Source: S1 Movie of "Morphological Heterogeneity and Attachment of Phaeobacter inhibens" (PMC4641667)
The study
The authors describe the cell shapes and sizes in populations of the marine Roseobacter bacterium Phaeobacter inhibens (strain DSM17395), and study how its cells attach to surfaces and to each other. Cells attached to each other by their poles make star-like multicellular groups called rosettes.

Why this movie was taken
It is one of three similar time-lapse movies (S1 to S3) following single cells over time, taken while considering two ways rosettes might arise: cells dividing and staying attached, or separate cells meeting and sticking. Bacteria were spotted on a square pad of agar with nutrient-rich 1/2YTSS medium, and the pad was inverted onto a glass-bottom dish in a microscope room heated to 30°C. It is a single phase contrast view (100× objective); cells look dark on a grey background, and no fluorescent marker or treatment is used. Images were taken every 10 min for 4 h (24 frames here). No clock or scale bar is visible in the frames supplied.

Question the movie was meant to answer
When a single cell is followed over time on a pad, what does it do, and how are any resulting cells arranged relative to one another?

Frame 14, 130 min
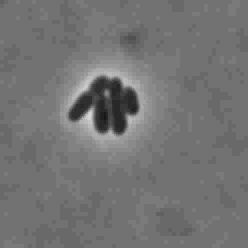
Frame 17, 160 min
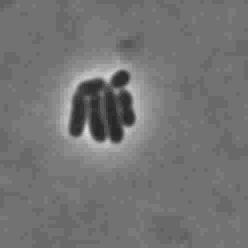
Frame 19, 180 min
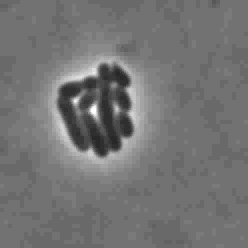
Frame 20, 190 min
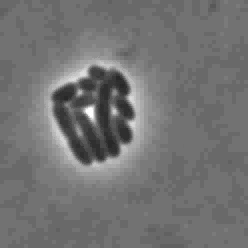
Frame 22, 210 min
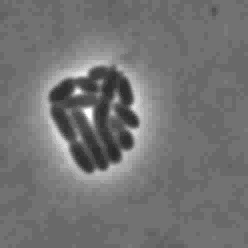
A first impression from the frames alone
An end-to-end junction that stays in contact for about 100 min, unlike the pairs that slip apart. Seen: the outer cell kinks at 130 min, folds past a right angle by 180 min, and its two arms still meet end to end at the same corner at 230 min, even though both arms constrict again. The first sisters lost this contact in one interval (60-70 min). At 200-210 min the crosswise inner cell's end also appears to reach the corner, so about three ends briefly converge there. Inference: new-pole contact may vary between sister pairs, either through retained wall or adhesive, or because neighbours trap the corner. This is the closest local thing to a rosette start and qualifies the reading that new poles simply slip apart. Overlap could fake the third contact.

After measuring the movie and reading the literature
Some sister bacteria keep touching while folding
In growing clusters of the marine bacterium Phaeobacter, 3 of the 10 sister-cell pairs that were followed folded into a corner and were still end to end when filming stopped, but the images cannot tell a real bond from cells simply pressed together.

Whether sister rods stay joined at their new poles cannot be tested in these movies: there is no membrane or lectin stain and no release from the pad. What can be seen is which pairs stay end to end. Of 10 sister pairs I followed in three movies, chosen for being traceable, 3 folded into a corner that was still closed at the end (1 in S1, 2 in S2, one of them weak) and 7 did not, including both pairs followed in S3.

The reported corner is real. In S1 the upper-left cell kinks at frame 14 and its halves meet at one edge corner until frame 24. The arms fold from about 168 degrees to 87 by frame 18 and stay at 87-99, so to a right angle, not clearly past it. Both arms divide again. Its identity before frame 14 rests on one large rearrangement.

Contact is less secure than proximity. The bridge is dark (53-66) in 9 of 11 frames and a pair that opens jumps from 47 to 95. But touching flanks commonly read 65-81, the first sisters slip at only 24 to 40, and a staggered S3 pair still reads 47-55. The measure can see a gap, not a bond.

The three-ended junction is weak. A crosswise cell touches only in frames 21 and 22, when the arm-to-arm bridge lightens to 80-82, and is gone by frame 23. Those frames are nearly one time point, with almost no growth in all three movies, so the 100 min span is also nominal. This is a passing collision, not recruitment to a centre.

The simplest cause, untested, is mechanical: edge pairs fold round growing neighbours and stay closed unless pushed apart. Against it, held corners are the minority and this one lasted through 10 intervals; a retained envelope link would look the same. Rosette adhesive is less likely: Fig 3 places lectin on an outer pole of constricted cells, although in liquid culture.

The source paper says only that cells did not divide into rosettes or align to a centre, and leaves division into rosettes formally open; the corner does not contradict it. The nearest paper, PMC2818839, scored sister arrangements of E. coli on agar and found most slide and a few do not; PMC5856753 explains such rearrangement by adhesion and tension. Linked or hinged sisters are described in PMC9075953 and PMC4999543. What remains new is a followed corner in P. inhibens, of low interest without staining.

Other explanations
(1) Retained wall, envelope or sister-linking material acting as a hinge (about 25%). For: the same ends stay together through an 80 deg fold; unequal fate among 10 pairs. Against: contact no darker than touching neighbours; bridge weakens to 80-82 in frames 21-22. Untested; may coexist with the best explanation.
(2) Rosette polysaccharide at the corner (about 5%). For: the species makes it at poles. Against: Fig 3 shows lectin on an outer pole of constricted cells, not at the division site; the third end is not retained. Those are liquid-culture cells, so this is indirect.
(3) Overlap or unresolved gap throughout, arms already parted (about 5%). For: flank neighbours and end-on pairs read 65-87, overlapping the corner; the staggered S3 pair still reads 47-55. Against: the outer outline of the corner is continuous by eye in every frame.

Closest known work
Nearest: PMC2818839 (opened in passages): E. coli on agar, 95.2% of 83 daughter pairs slide side by side, 4.8% miscellaneous; lpp, pal and tolB mutants and hyaluronic gel shift this. Same: sister arrangement varies. Differs: species, first divisions, no lifetime of a folded corner. Left as new: only a followed folded corner in P. inhibens.
PMC5856753 (opened in passages): polar substrate adhesion puts daughters under tension and drives rearrangement after septation. Same mechanics; different adhesion and species.
PMC4999543 (opened in passages): hinged V-shaped sisters in snapping Actinobacteria; Caulobacter and E. coli named as gradual separators. Same shape, different mechanism.
PMC9075953 (opened in passages): P. aeruginosa pslG mutant sisters linked by polysaccharide. Same idea as the linking rival, in a mutant and stained.
PMC4641667 (source, opened): same movies, junctions not followed.

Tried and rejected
Rosette start: rejected, third end present in two nearly identical frames and then gone. Bridge darkness as proof of bonding: rejected, touching neighbours overlap it and it misses the first sisters' slip and the S3 stagger. Fold past 90 deg: not found. The earlier idea that held corners are the normal outcome: withdrawn, 3 of 10. Seed jitter gave the same value almost everywhere, so it tests seed choice only, not noise. Area growth below 90 is unreliable late because enclosed gaps fill. Angles for S3 frames 12-14 and the S2 left corner at frame 23 not used. Searches for sister-junction lifetimes in Phaeobacter or other rosette formers found nothing closer.

